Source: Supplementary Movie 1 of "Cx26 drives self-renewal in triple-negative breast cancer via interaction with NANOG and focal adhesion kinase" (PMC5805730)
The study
The authors study connexins, the proteins that form gap junctions, in human triple-negative breast cancer cells. They compare cancer stem cells (CSCs), enriched in cell lines by sorting for a NANOG promoter-driven GFP reporter, with non-CSCs, and ask what connexin 26 does in them.

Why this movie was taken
It is a gap junction dye diffusion assay in cultured MDA-MB-231 CSCs, plated on coverslips at sub-confluent density the day before. A single cell within a cluster was microinjected with two tracers together: biocytin-rhodamine (red), which can pass into neighbouring cells where gap junctions are functional, and Cy5-labelled IgG (far-red), which marks the injected donor cell. Time-lapse began immediately after injection. Three greyscale panels lie side by side: two fluorescence channels (left and middle) and phase contrast (right). The panels are not labelled; left is probably biocytin-rhodamine and middle Cy5 IgG, but this is unsure. 25 frames; no clock or scale bar, and the frame interval is not stated.

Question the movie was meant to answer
Does the injected dye stay in the donor cell or appear in neighbouring cells over time?

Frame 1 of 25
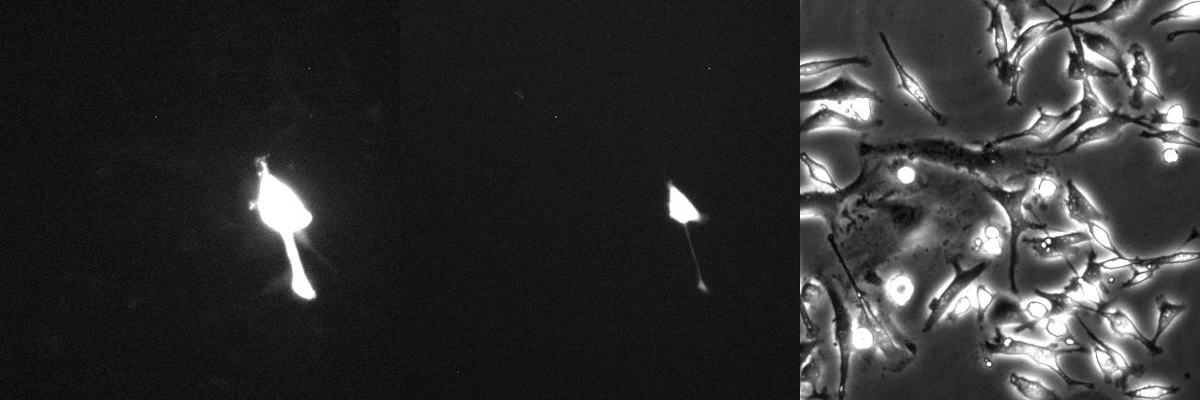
These are triple-negative breast cancer cells of the stem-like, NANOG-reporter-enriched fraction, growing as a loose, sub-confluent culture. Phase contrast shows mostly spindle-shaped, mesenchymal-looking cells touching through thin processes, alongside rounded, refractile cells that may be dividing, loosely attached or dying, and one very large, flattened cell.

Where two cells touch, connexin hexamers in each membrane can dock into gap junction channels, which generally pass ions and molecules up to about 1 kDa [PMC11182087]. Biocytin-rhodamine falls under that limit, whereas IgG, at about 150 kDa, is far too large and should stay in the injected cell. Contact alone does not mean coupling: connexins can also be held inside the cell, or form closed channels. The assay therefore asks whether these cells' contacts conduct.

Just after injection, both tracers mark the same cell, a flat, angular donor at the open edge of the cluster, with a thread-thin process ending in a small swelling. A narrow, refractile spindle cell abuts its base, and a star-shaped cell lies at the process tip. IgG outlines the donor sharply, whereas the probable biocytin-rhodamine looks broader and forms a blunt club over the star-shaped cell, with faint hints of two side arms. Saturation and glare could explain this, but some dye may already have crossed. No neighbour is yet clearly labelled, so this is the baseline.

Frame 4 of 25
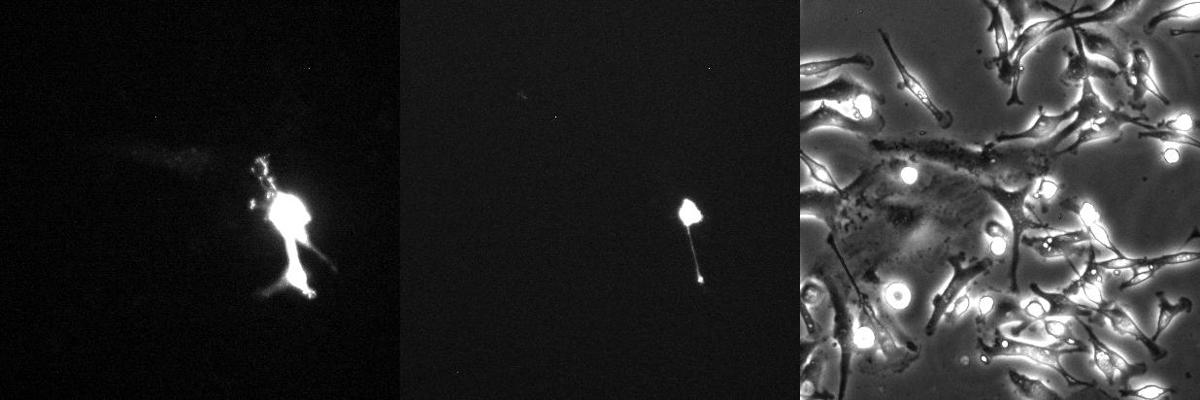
The small tracer is appearing beyond the cell marked by IgG, the pattern expected if the donor's gap junctions conduct. In the probable biocytin-rhodamine panel three places strengthen together. One slender arm lies along the tail of the refractile spindle cell that abuts the donor, another along an arm of the star-shaped cell at the tip of the donor's process. The third is a weak, even haze over an elongated, granular cell along the upper margin of the large flattened cell; it was barely present at the start and is now nearly fourfold stronger, with a first few brighter points. An even haze is what dye entering cytosol would give. None has a visible Cy5 IgG counterpart, which argues against cytoplasm flowing through a wide bridge. Donor extensions too thin to show IgG remain possible for the arms, but IgG does show in the donor's own thread-thin process.

Meanwhile, the donor quickly pulls in its angular end and rounds up within one frame, leaving beaded strands, probably retraction fibres and membrane remnants still holding tracer. Injection stress could have triggered actomyosin contraction. IgG remains in its body and process, so it has not grossly ruptured, although minor leakage is possible.

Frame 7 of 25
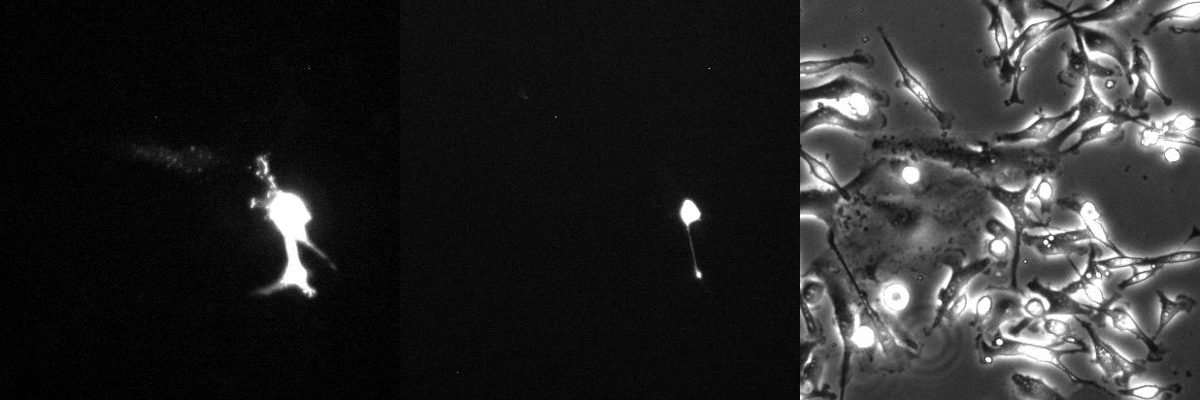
The elongated granular cell at the upper margin of the giant flattened cell now looks like a real recipient of the small tracer. Its haze keeps growing along the cell's length, in the dim parts as well as the bright ones, and puncta sharpen within it. Dye entering through contacts would first fill the cytosol like this, then be captured by vesicles or other organelles, which the puncta suggest. Cy5 IgG is absent there and remains in the donor body and process, consistent with a size-selective route such as gap junctions. The donor's beaded strands reach toward the near end of this cell, so contacts there may have carried the dye. Granule autofluorescence fits poorly, since the signal was nearly absent at the start. Endocytosis of leaked dye remains possible, though it might be expected to label other nearby cells similarly.

The arm on the spindle cell's tail also brightens further, so tracer is still entering it. The donor's rapid contraction has largely stopped and its IgG is retained, so it is still intact. Away from it, a lumpy, refractile cell or cell clump, possibly dying, appears and shifts along the gap toward other rounded cells.

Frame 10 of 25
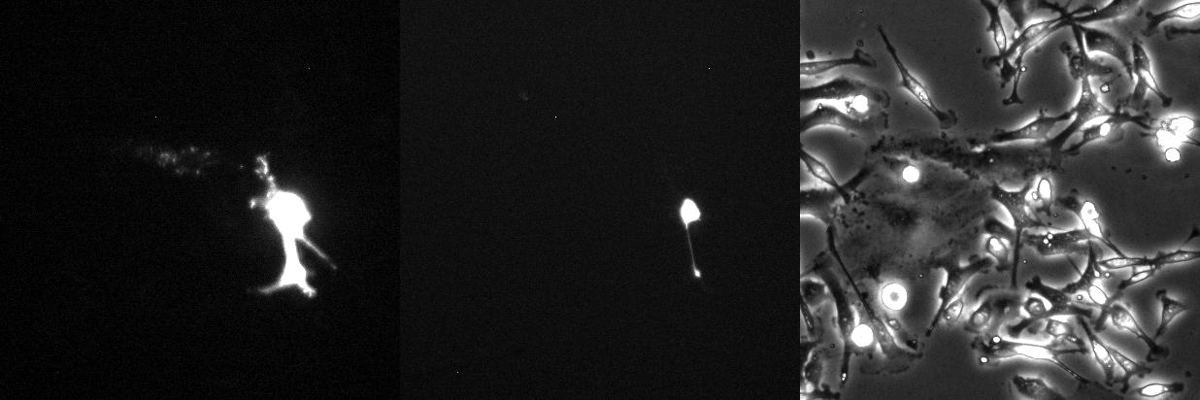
The granular recipient stops filling and starts concentrating its small tracer. Its total signal levels off, the diffuse part thins and the puncta sharpen around a dim oval that is probably the nucleus. This fits cytosolic dye being sequestered in perinuclear vesicles or organelles. One bead also parts from the tip of the donor's beaded strand and edges toward this cell, so a little tracer may arrive as donor membrane or vesicles rather than through channels. Cy5 IgG remains confined to the donor, which holds its shape.

The arms can now be placed against phase contrast. The flared label at the process end follows a star-shaped neighbour well beyond the IgG-filled swelling, supporting transfer into that cell rather than mere glare. The side arm lies on the tail of the abutting spindle cell, whose refractile body now presses along the rounded donor as if sliding past it. That tail still brightens, so exchange with this cell is continuing rather than purely early.

Nearby, two refractile, rounded cells flatten and spread, regaining adhesion. These cells evidently remain viable.

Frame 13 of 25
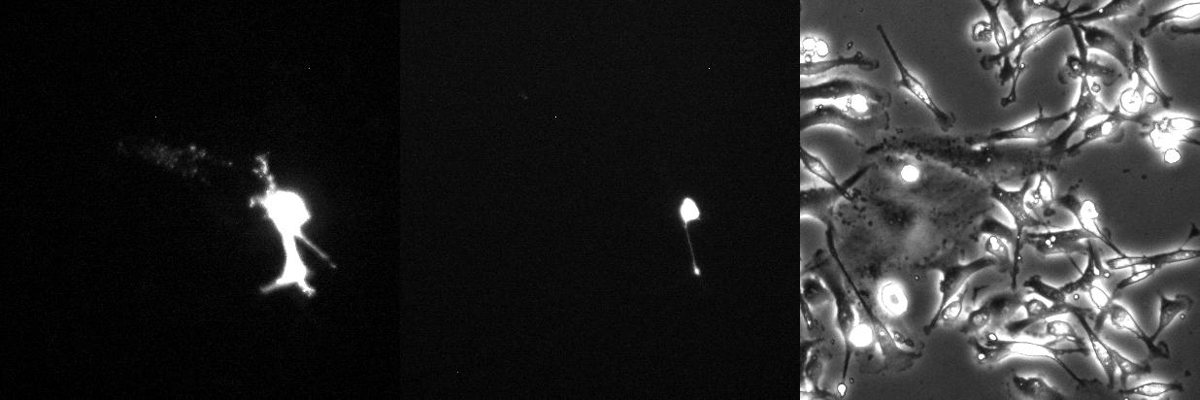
The donor still confines IgG, so the small tracer's wider distribution remains size-selective. Entry has slowed: the granular recipient gains nothing more, and the label in the spindle cell's tail levels off. Saturation in the donor hides how much it has lost. In the granular recipient puncta shift in both directions, a few now nearer the donor, as tracer-bearing organelles would. The bead that parted from the donor's strand moves on toward this cell, probably carried along its surface or inside its near end.

The spindle neighbour's refractile body shrinks from view against the donor while its labelled tail stays anchored, as if the cell is working its way past. At the donor's process end, a side arm of the star-shaped neighbour's label shortens and thickens while the IgG-positive swelling hardly moves. This independent remodelling strengthens the case for transfer into a separate living cell.

Elsewhere, a refractile cluster drifts across the open space, so it must be floating. A rounded, granular cell also appears abruptly against attached cells and then nearly stops; with no obvious flat precursor, it more likely drifted in and lodged than rounded up for mitosis.

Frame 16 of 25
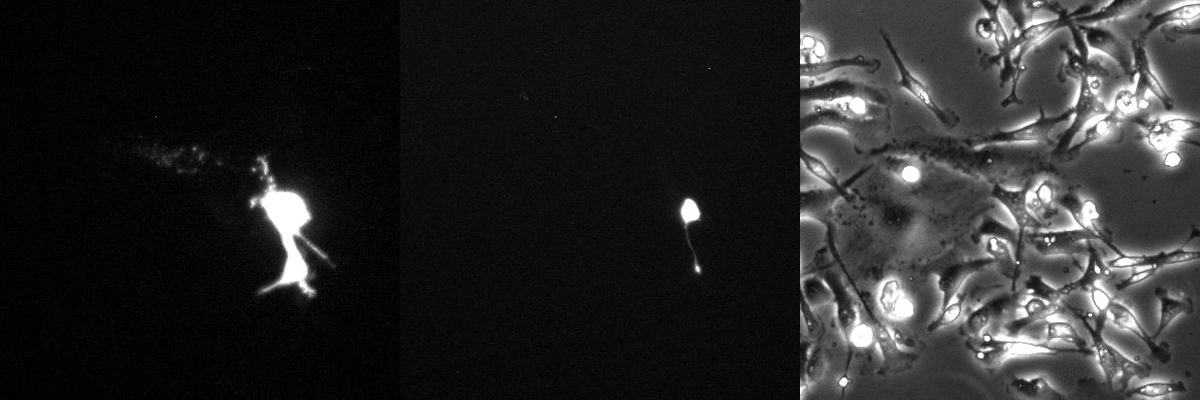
A tumour cell beside the giant flattened cell now appears to divide. It had stayed round, refractile and in place since the start, with a central density; that density became oblong as the cell lengthened, and the cell is now pinched into two lobes, as expected when a cleavage furrow cuts a mitotic cell. The lobes stay together with uneven, refractile surfaces through the rest of the interval, perhaps from cortical blebbing. Apoptotic blebbing remains possible until both daughters spread. In human cells a furrow usually takes minutes to close, so successive frames are probably minutes apart.

The small tracer makes a faint new advance. A spindle cell touching the star-shaped neighbour, not the donor itself, begins to show a weak trace with no IgG, as expected if dye passes on from a first recipient. The label in the abutting spindle's tail also rises again. IgG remains in the donor, whose process bows slightly. In the granular recipient the puncta rearrange without brightening, which fits trafficking of captured tracer, and the stray bead reaches the cell's near end. The star-shaped neighbour extends its side arm slightly, consistent with a living, motile cell.

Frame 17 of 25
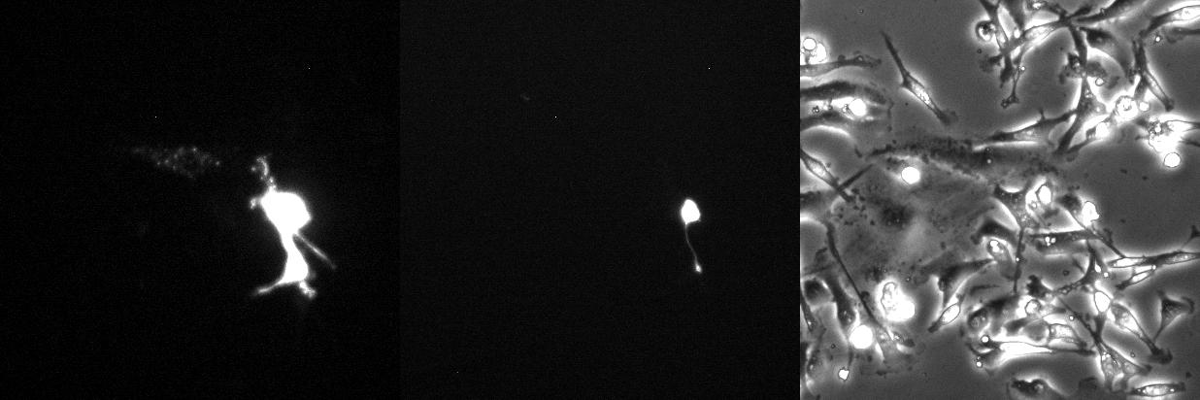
The tracer distribution hardly changes in this single step. The granular recipient keeps its small tracer in puncta around its dim, nucleus-like centre, shifting only slightly and without brightening, as a retained store would. Phase contrast places them in the dark, granule-rich cell along the giant cell's upper margin, and the giant cell itself stays unlabelled, so the two are separate cells. The stray bead now sits among the recipient's nearest puncta.

The donor's looped, beaded strand still reaches toward that cell, so the contact may persist. The donor retains its IgG. The faint trace in the spindle cell beyond the star-shaped neighbour is slightly clearer, still without IgG, so slow onward spread of the small tracer remains likely.

The labelled spindle neighbour continues past the donor: its flattened, dark front lies on one side and its tail on the other. The presumed dividing pair remains lobed and refractile without spreading, so division versus apoptotic blebbing is still unresolved.

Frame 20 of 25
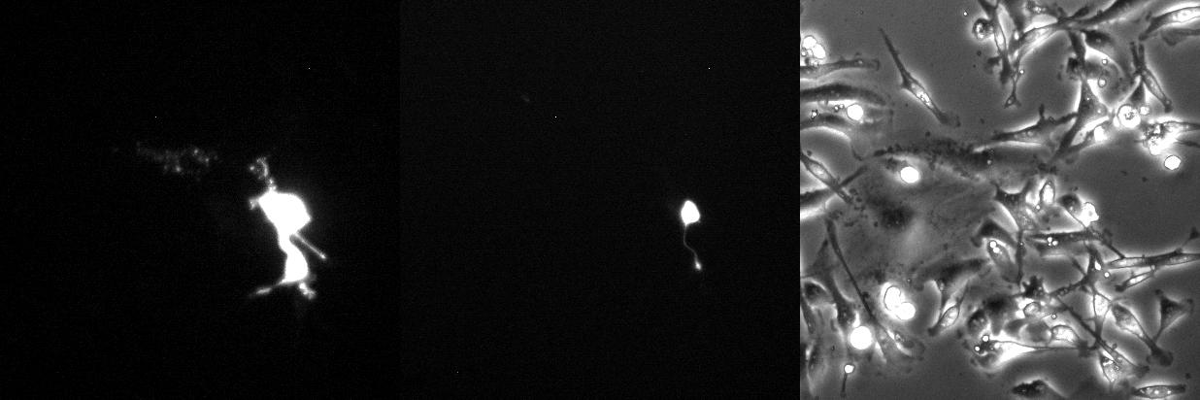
The spindle cell that took up small tracer now pulls its tail in. The labelled arm beside the donor keeps its length until the last frame, then shortens abruptly, probably through actomyosin-driven retraction of a trailing tail. In phase contrast one continuous edge runs from a flattened, vesicle-bearing cell body beyond the donor, past the donor, into this tail, so a single neighbour appears to have slid past the rounded donor. Its tracer-filled outline has moved with it, which supports dye inside that cell rather than in a donor extension.

The donor keeps its IgG, stays rounded and lobed, and its process bows further as its swelling moves slightly closer, suggesting slack rather than tension. The weak trace in the spindle cell beyond the star-shaped neighbour persists, so slow onward spread is real but slight. In the granular recipient puncta shift back toward the donor without sustained brightening, as expected if they are a retained, mobile store.

The presumed dividing pair has not yet spread, which leaves division unproven. Nearby cells continue to change shape, and one spindle cell extends a short side protrusion.

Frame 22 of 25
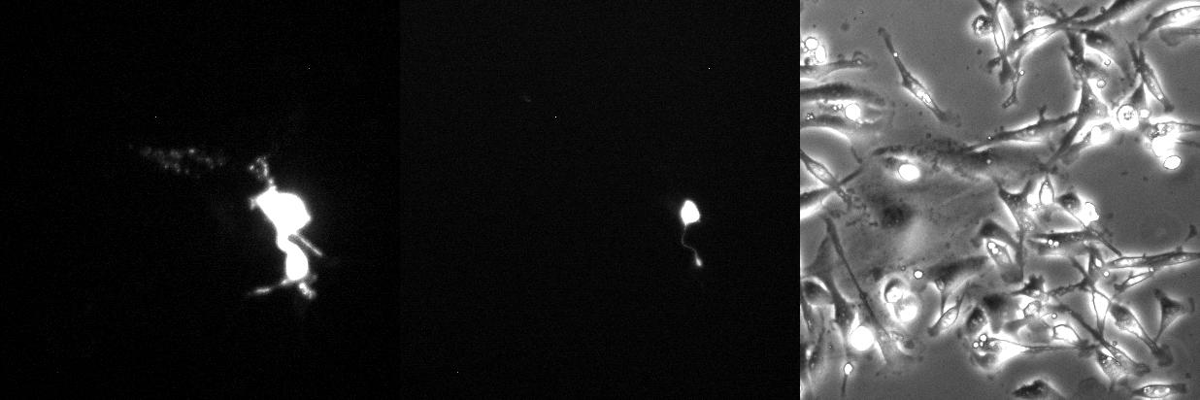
The presumed dividing pair beside the giant flattened cell now resolves into two cells of similar size: the uneven lobes become smooth, round and distinct, then lose much of their refractility as internal detail shows. This is what daughters do when cortical tension relaxes and they begin to flatten, and it favours a completed division. A dying pair that swells and loses membrane integrity would also dim, so clear spreading is still needed. A small refractile body appears nearby, probably drifting debris.

The donor's IgG-filled process buckles further, with its end swelling drawn slightly closer, so the donor and the star-shaped recipient there are probably being pulled together without breaking contact. The labelled tail of the spindle neighbour shortens only a little more.

The small tracer advances only faintly. The trace in the spindle cell beyond the star-shaped recipient persists, and a weak signal is growing over a vesicle-rich cell between the donor and the giant cell, again without IgG. In the granular recipient, puncta move away from the donor again without sustained brightening, so the shifts are reversible, as with organelles moving both ways.

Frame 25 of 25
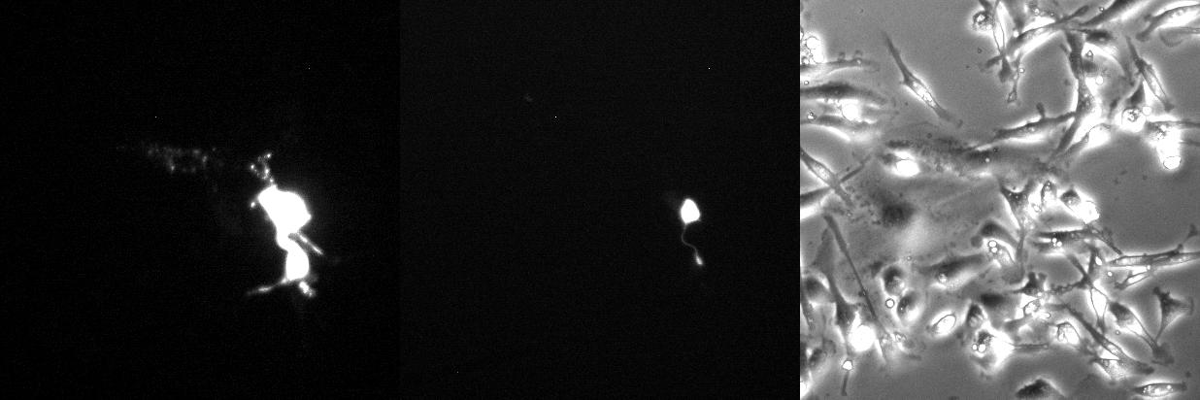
The pair beside the giant flattened cell settles as two living daughters: both lose their bright, refractile rims over successive frames, darken, show internal detail and broaden against the substrate. Such flattening fits cells rebuilding adhesions after division and makes apoptotic blebbing unlikely. Close by, a spindle cell does the reverse, withdrawing its two long processes from a neighbour and becoming a compact, refractile oval. It may be rounding for mitosis or simply losing adhesion; no division is seen.

The small tracer creeps slightly further by the end. Weak signal grows over the vesicle-rich cell between donor and giant cell, including a brief bright spot, and over a spindle cell touching the labelled tail. Cy5 IgG stays bright only in the donor; a very faint haze over the adjoining, dye-filled spindle body is probably bleed-through or scattered light, though slight mixing is not excluded. The granular recipient's puncta shift a little toward the donor without brightening. Overall, the small tracer probably filled three contacting neighbours while IgG did not, with only traces passing further, consistent with limited gap-junction coupling. Without a channel blocker or connexin loss, this movie cannot identify the connexin or fully exclude leak and uptake.

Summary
Docked connexin channels let small molecules diffuse between cells but exclude IgG. By frame 2 the injected cell had rounded up within a sub-confluent, mostly spindle-shaped culture, leaving beaded strands that kept the probable biocytin-rhodamine. Probable Cy5 IgG stayed in its body and thread-thin process through frame 25, so the cell never grossly ruptured. The small tracer went further. It filled an abutting spindle cell and a star-shaped cell at the process tip, and rose as an even haze in an elongated, granular cell until about frame 7. There the haze then thinned while puncta sharpened around a nucleus-like oval and shuffled both ways. The spindle cell's labelled tail brightened until about frame 20, when it retracted as the cell slid past the donor. From about frame 15 faint traces appeared in a few cells further out; most cells stayed dark. The donor's process bowed and buckled as its end drew closer. Elsewhere, a cell that had been round since the start furrowed at frame 14 and gave two flattening daughters by frame 25, so the culture remained broadly viable. The frame interval is not stated, so I give no clock times.

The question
The dye does not stay wholly in the donor. Three contacting neighbours gain small tracer without matching IgG: two probably early and strongly, one weakly. Further cells gain only traces, and most of the dozens in view none, so transfer is real but limited. This agrees with calcein spreading only minimally between MDA-MB-231 cells in another study [PMC7991056]. Gap junctions are the likeliest route, because the tracer is size-selected, appears at contacts and fills cytosol before puncta. Autofluorescence is unlikely, since the granular cell was nearly dark at frame 1. Uptake of leaked dye or donor fragments could add to the signal. Unlabelled panels, donor saturation, and the absence of a blocker or an uninjected control limit the answer, and the connexin is not identified.

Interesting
First, the granular recipient turns an even haze into puncta (frames 7 to 10). Lysosomal or endosomal capture of cytosolic dye is a good guess. Separately, between about frames 9 and 17 one tracer-bearing bead travels from the donor's strand to this cell, so a second route, uptake of donor membrane, may run beside the channels. Test with LysoTracker, a membrane dye in the donor, a gap junction blocker and an endocytosis inhibitor.

Second, the spindle recipient appears to slide past the rounded donor while still loaded with dye. Coupling may therefore survive, or at least precede, cell movement. I am fairly confident of the movement, less so of continued coupling during it. Test by bleaching the recipient mid-passage and watching for recovery.

Third, the donor contracts at once, then its process slackens and buckles. Injection may trigger calcium entry and actomyosin contraction, with later buckling as the process's ends draw together. The shape change is clear; its cause is a guess. Test with calcium imaging, buffer-only injection, and ROCK or myosin inhibition, and check whether injection itself partly closes gap junctions, which high calcium can do and which would make coupling look more limited than it is.

